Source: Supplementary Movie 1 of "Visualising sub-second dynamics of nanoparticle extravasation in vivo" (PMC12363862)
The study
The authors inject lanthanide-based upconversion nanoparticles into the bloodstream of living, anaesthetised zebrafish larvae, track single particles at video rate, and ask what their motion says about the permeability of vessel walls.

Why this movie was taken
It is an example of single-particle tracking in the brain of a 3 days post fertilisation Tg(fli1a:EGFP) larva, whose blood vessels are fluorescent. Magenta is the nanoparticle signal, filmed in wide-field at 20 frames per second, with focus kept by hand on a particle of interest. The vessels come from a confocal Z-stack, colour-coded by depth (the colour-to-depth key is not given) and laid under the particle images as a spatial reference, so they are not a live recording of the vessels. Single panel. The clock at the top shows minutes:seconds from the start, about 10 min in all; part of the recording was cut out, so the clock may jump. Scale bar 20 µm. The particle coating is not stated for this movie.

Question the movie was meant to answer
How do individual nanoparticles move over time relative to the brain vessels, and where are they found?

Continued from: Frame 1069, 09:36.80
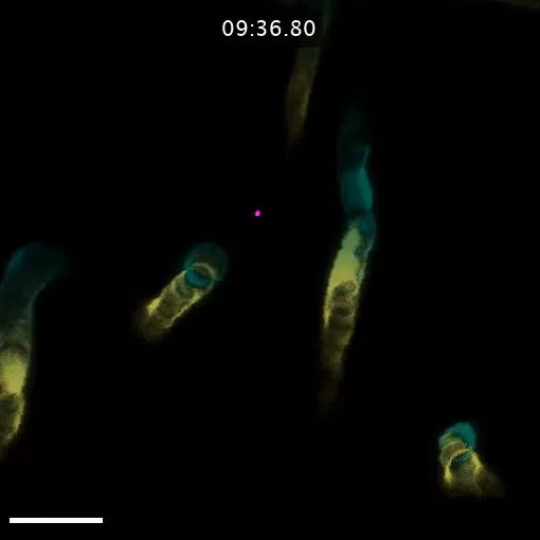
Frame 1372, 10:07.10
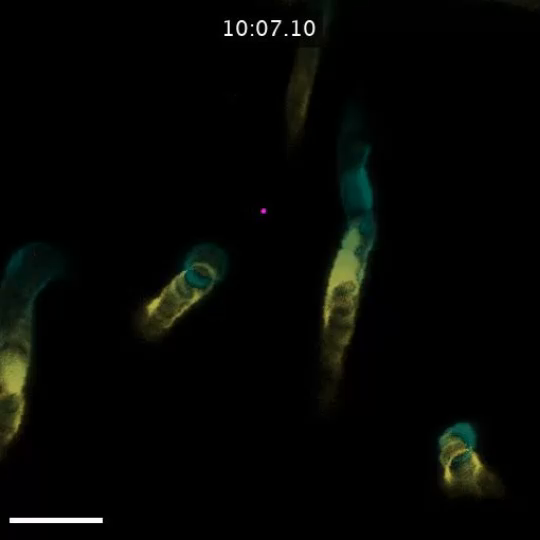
Brain tissue now appears to confine the nanoparticle loosely rather than hold it fast. Over 30 s it makes two inward trips toward the central capillary and back. The first covers nearly 2 µm and has reversed by 09:47; after some 7 s of near-rest, the second goes 3 µm in 4 s, waits about 2 s, and returns in under 3 s at about 1.2 µm/s. It ends only about 1.4 µm from its start, roughly 12 µm outside the mapped wall.

Both trips follow the same line, close to the one the particle took out of the vessel, and successive 0.3 s moves keep their direction for about a second. The apparent diffusion coefficient over a few seconds, about 0.1–0.2 µm²/s, is tens of times below that expected for a small nanoparticle in water, but such persistent runs are not what simple hindered diffusion gives. Vesicles moved by opposing motors show runs, pauses and reversals of this kind (PMC10662051), so transport inside a cell fits at least as well as a particle pushed to and fro along a narrow extracellular channel. Movement of the tissue itself by a few micrometres is not excluded.

Bright signals over the central capillary's end at 09:46.40 and the lower-right vessel at 09:56.90 show that sparse circulation continues within the mapped vessels. A tissue location is therefore the likeliest outcome, but the route through the wall and the compartment that now holds the particle remain unknown.

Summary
The larva's brain capillaries carry nanoparticles in flowing blood, and their endothelium separates that stream from neural tissue. From 00:00 to about 00:07, particles crossed the capillaries within fractions of a second; one streak at 00:04.20 suggests about 300 µm/s or more. One particle stayed within about 1 µm at the end of the central capillary, creeping steadily, so it was shielded from flow or adhering.

After the cut, a particle, possibly the same one, was still confined at that vessel end from 07:59.90. Circulating particles were sparser, and some appeared briefly at the capillary's turn. From about 08:38 the confined particle crept along the rim; at 08:47.30 it set off, crossed the mapped outline and by 08:51.20 lay about 5 µm outside it, on an unbroken path. It shuttled, then advanced to about 12 µm by 09:17.60, stalled until 09:36.80, made two 2–3 µm trips inward and back by 10:07.10, and then stayed within about 0.7 µm of one place until the film ends at 10:19.70. Nearly all this travel lay along one line, in runs and pauses. Transport inside a cell and movement along a narrow extracellular channel both fit; random hindered diffusion alone fits less well.

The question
The movie answers the question well for one particle. It shows three kinds of motion: fast transit in the blood (00:04.20 to 00:04.50), confinement at a capillary wall (00:00 to 00:07.20 and 07:59.90 to 08:47.30), and slow stop-and-go movement over apparently vessel-free tissue (from about 08:47.60 to the end). Particles were therefore found over lumens, at the wall and probably in brain tissue.

The final distance, about 12 µm, far exceeds the map offset of about 2–3 µm suspected before the cut, and after the cut nearly all brief circulating signals fall inside the mapped vessels. The departure from the wall was seen step by step. However, the cut leaves the particle's identity before and after it unproven, the particle was already at the rim when it left, and the map is neither live nor matched in depth. The movie supports extravasation of one particle, but shows neither the route through the endothelium nor how often it happens.

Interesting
1. The particle waited at the wall before moving away within seconds. In 3-day zebrafish brain, tight junctions stopped gold nanoparticles at every contact examined, while gold-filled vesicles were abundant and gold filled the basement membrane (PMC6726461). The wait could therefore be in an endothelial vesicle or in that membrane, with release as the slow step. Confidence is low to moderate, from one particle. Live two-colour imaging with labelled basement membrane, endosomes and junctions could locate the wait; many uncut tracks would give dwell times.

2. The tissue particle ran, stalled and reversed along one line that continues the capillary's axis. This could be motor transport in a cell process, such as that of a microglial or perivascular cell, or a narrow channel beside an unmapped vessel branch. In another brain recording from the same study, a particle outside the vessels likewise moved about 4 µm in persistent steps and then stayed nearly still. Confidence is moderate to high that motion was restricted and directional, low on the cause. Labelled microglia, vessels and microtubules, a microtubule-disrupting drug and a live reference for larval movement would separate these.

3. Particles reappeared and sometimes seemed to slow at the central capillary's turn, where none stayed. Local flow or a stickier endothelial patch could favour contact. Confidence is low, because out-of-plane flow would also keep particles compact there. Mapping arrests against flow speed in many bends and straight segments, with blood flow slowed or particle coating changed, would test it.

